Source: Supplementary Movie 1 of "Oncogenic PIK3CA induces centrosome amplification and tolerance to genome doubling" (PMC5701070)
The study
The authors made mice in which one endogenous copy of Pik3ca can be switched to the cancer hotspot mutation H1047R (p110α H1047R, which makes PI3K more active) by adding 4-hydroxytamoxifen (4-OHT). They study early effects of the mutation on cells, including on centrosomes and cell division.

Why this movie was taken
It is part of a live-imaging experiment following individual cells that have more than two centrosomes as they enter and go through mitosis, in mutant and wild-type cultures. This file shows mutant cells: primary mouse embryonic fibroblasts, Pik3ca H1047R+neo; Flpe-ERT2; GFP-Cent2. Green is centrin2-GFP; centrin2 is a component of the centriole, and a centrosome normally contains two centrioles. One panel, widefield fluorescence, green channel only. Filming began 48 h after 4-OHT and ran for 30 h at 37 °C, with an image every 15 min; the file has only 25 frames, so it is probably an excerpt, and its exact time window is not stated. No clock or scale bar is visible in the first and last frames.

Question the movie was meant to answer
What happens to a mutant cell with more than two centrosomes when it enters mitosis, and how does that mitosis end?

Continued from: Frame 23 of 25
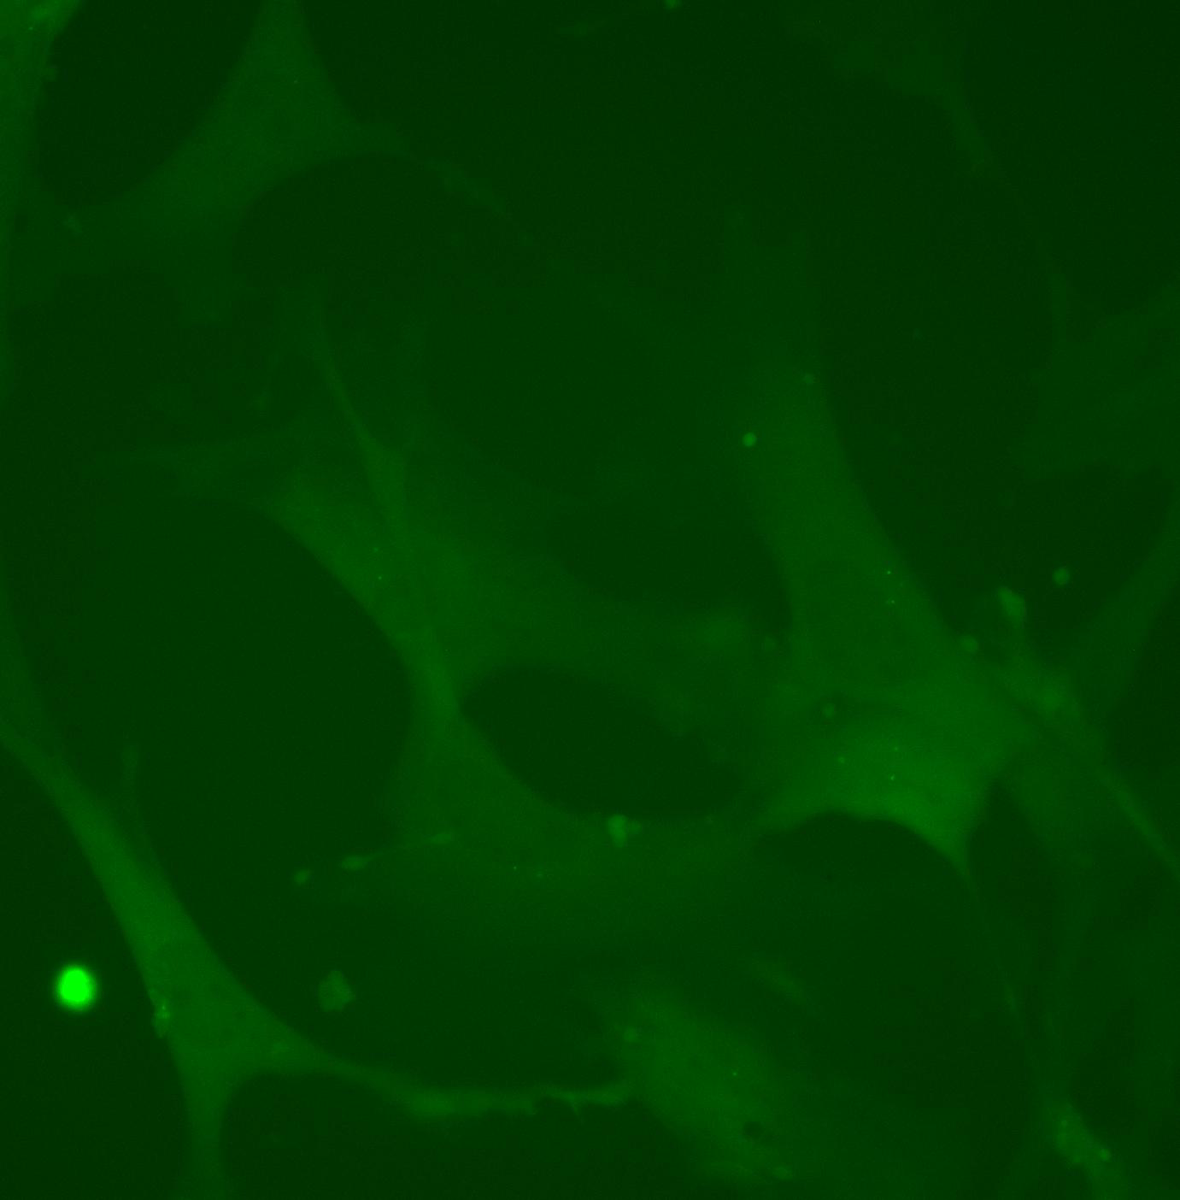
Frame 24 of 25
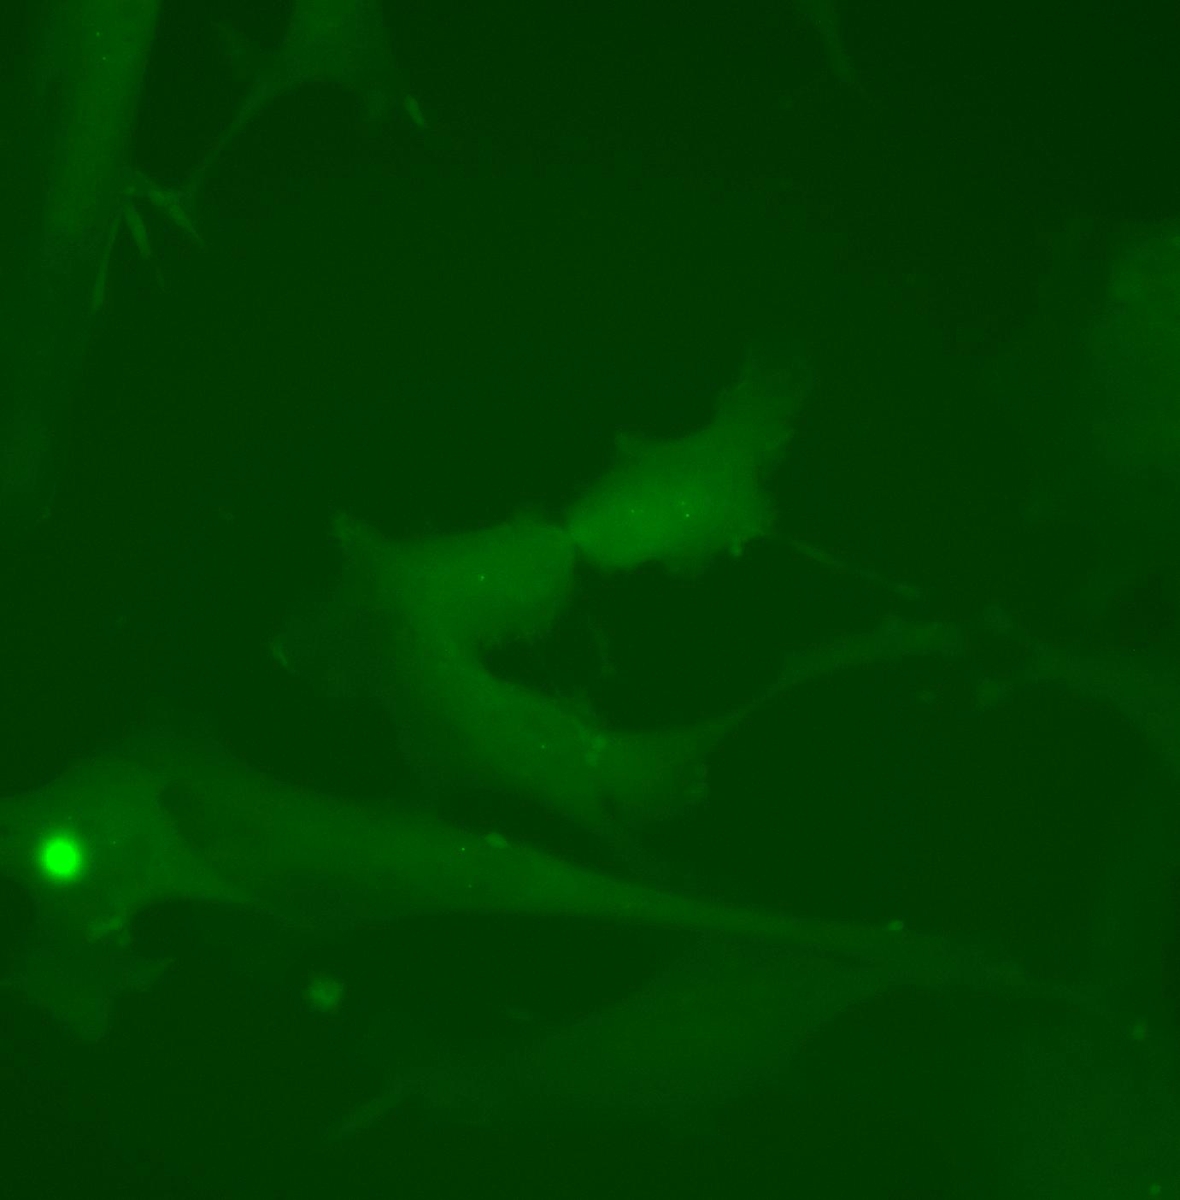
The cells have not re-fused; the movie has almost certainly jumped back to just after mitosis. The daughters again meet at a narrow waist, exactly as in the upper part of frame 8, and the compact cell, the elongated neighbour and the distant fibroblasts are all reset to their earlier shapes and places, which no cell process could do together. My reading of separation and continued interphase therefore stands.

This unspliced view shows what was cut away before. The right daughter has a close pair of centrin2-GFP puncta plus a separate focus, against one clear focus in the left, again favouring unequal centriole inheritance. The fibroblast under the left daughter is the one that lay beneath the rounded mother in frame 7: it keeps the same long process, the bright aggregates and its spread shape. It therefore joins the two sisters only by overlap, which makes their cytoplasm look continuous, and the thin strands between them are probably the mother's retraction fibres. The mother made two daughters, not three, at least as cell bodies.

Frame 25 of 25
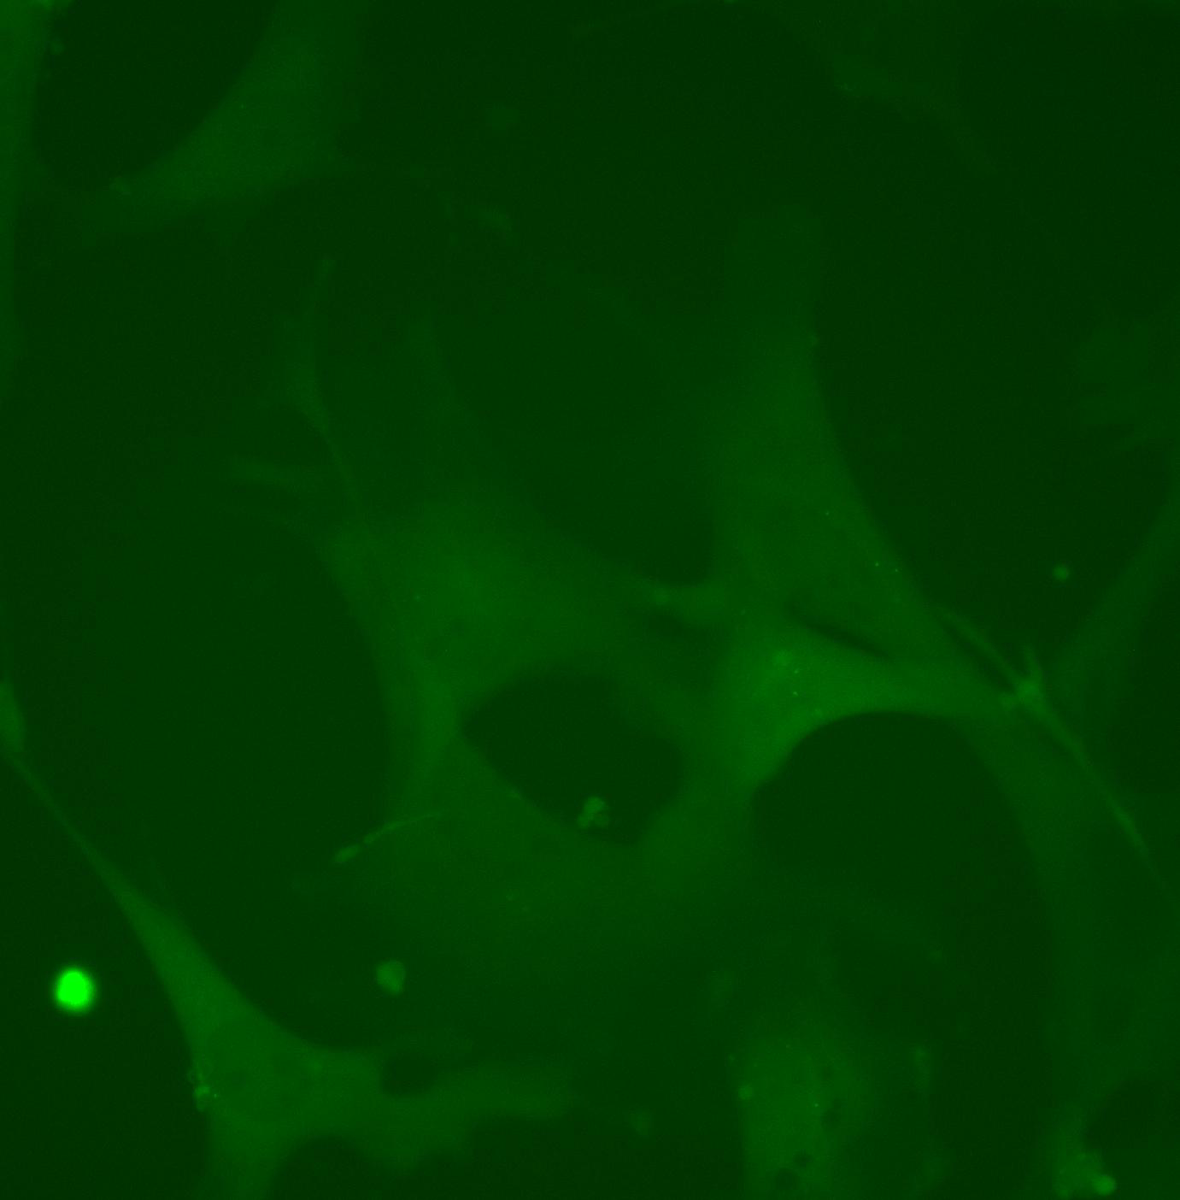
The sister cells are still separate, spread interphase fibroblasts. The whole field returns to its late arrangement, with the lower-left fibroblast again stretched between a long tail and a sideward process, so the previous image was almost certainly an out-of-order earlier view and no cell truly re-divided.

The right daughter, narrow and elongated, now shows three centrin2-GFP puncta, two clear and one dim. Since a G1 cell should hold two centrioles, this again favours an inherited extra, as do the four seen repeatedly since soon after division; new duplication at S phase would not explain so early a count. The compact neighbour, its free edge held in a taut, probably actomyosin-tensioned arc, has a close pair of puncta beside larger spots that may be aggregates.

The mother thus probably carried three centrosomes, divided into two cells and completed cytokinesis, with one centrosome going to one daughter and two to the other. Spindle clustering was never seen, and without wild-type cells nothing here can be credited to H1047R.

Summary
These fibroblasts crawl as flat cells until one rounds up, divides and spreads again. Times assume 15 min per frame and are nominal. Frame 24 is out of order: it is the complete view of the moment shown spliced in frame 8.

The future mother was spread in interphase from 0 to about 60 min, with six centrin2-GFP puncta distinct from 30 to 60 min (frames 3–5). By 75 min (frame 6) it had shortened and showed three separated foci, one toward one end and two toward the other, then it rounded further at 90 min. By 105 min it had become two cells joined at a narrow waist. These parted by 165 min (frame 12), probably after actomyosin constriction and abscission, and stayed separate to 360 min.

The right daughter held up to four puncta (frames 10, 14, 17 and 21) and the left a pair. Four plus two matches the six in the mother, as expected if she had three centrosomes instead of two.

The compact cell beside the left daughter is not a third daughter. It is a spread neighbour present from the first frame, recognisable by its long process and aggregates, that lay beneath the mother as she rounded.

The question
The movie answers this partly. A mutant cell that probably had three centrosomes (frames 3–6) rounded up (frame 7), divided into two (frames 8, 9 and 24) and completed cytokinesis, as its daughters separated without re-fusing (frames 12–25). Frames 10 and 21 best show the probable unequal outcome in the right daughter, four centrioles against two in the left.

How the extra centrosome was handled is only inferred. Two daughters, and a one-versus-two arrangement of foci that matches their centriole numbers, suggest clustering into two poles, but no image shows the spindle, and a transient multipolar stage could have been missed. Without a chromosome marker, equal DNA segregation cannot be judged. One mutant cell without wild-type cells cannot show an effect of H1047R.

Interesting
First, one daughter apparently inherited the extra centrosome and its sister a normal set. In tetraploid human cell lines, such asymmetric clustering in bipolar divisions yields daughters with a normal centrosome number, while those with too many often divide multipolarly, arrest or die (PMC7250578). Whether mutant fibroblasts with the extra set do better than that is open. I am fairly confident of the four-to-two split, since the counts recur and sum to six, but a vesicle could mimic a centriole. Confocal stacks with a pericentriolar marker, following both daughters through their next mitosis, would test it.

Second, the left daughter's close pair drifted apart and together, ending more than twice as far apart by frame 17, and the compact neighbour's two puncta were often well separated. This could be ordinary separation after cytokinesis, as in epithelial cell lines (PMC2893098), or weakened centrosome cohesion. The separation is clear, its cause is not. Measuring spacing in wild-type and mutant cells, with rootletin or C-Nap1 staining and a PI3K inhibitor, would distinguish these.

Third, in frame 21 the right daughter's four puncta lay as two pairs set apart, instead of the single cluster seen earlier. The two inherited centrosomes may act as separate microtubule centres in G1, or the pairs may have parted only briefly, since the arrangement is clear in one frame. My confidence is low. A microtubule-end marker such as EB3, imaged every minute, would show whether each pair organises its own array.

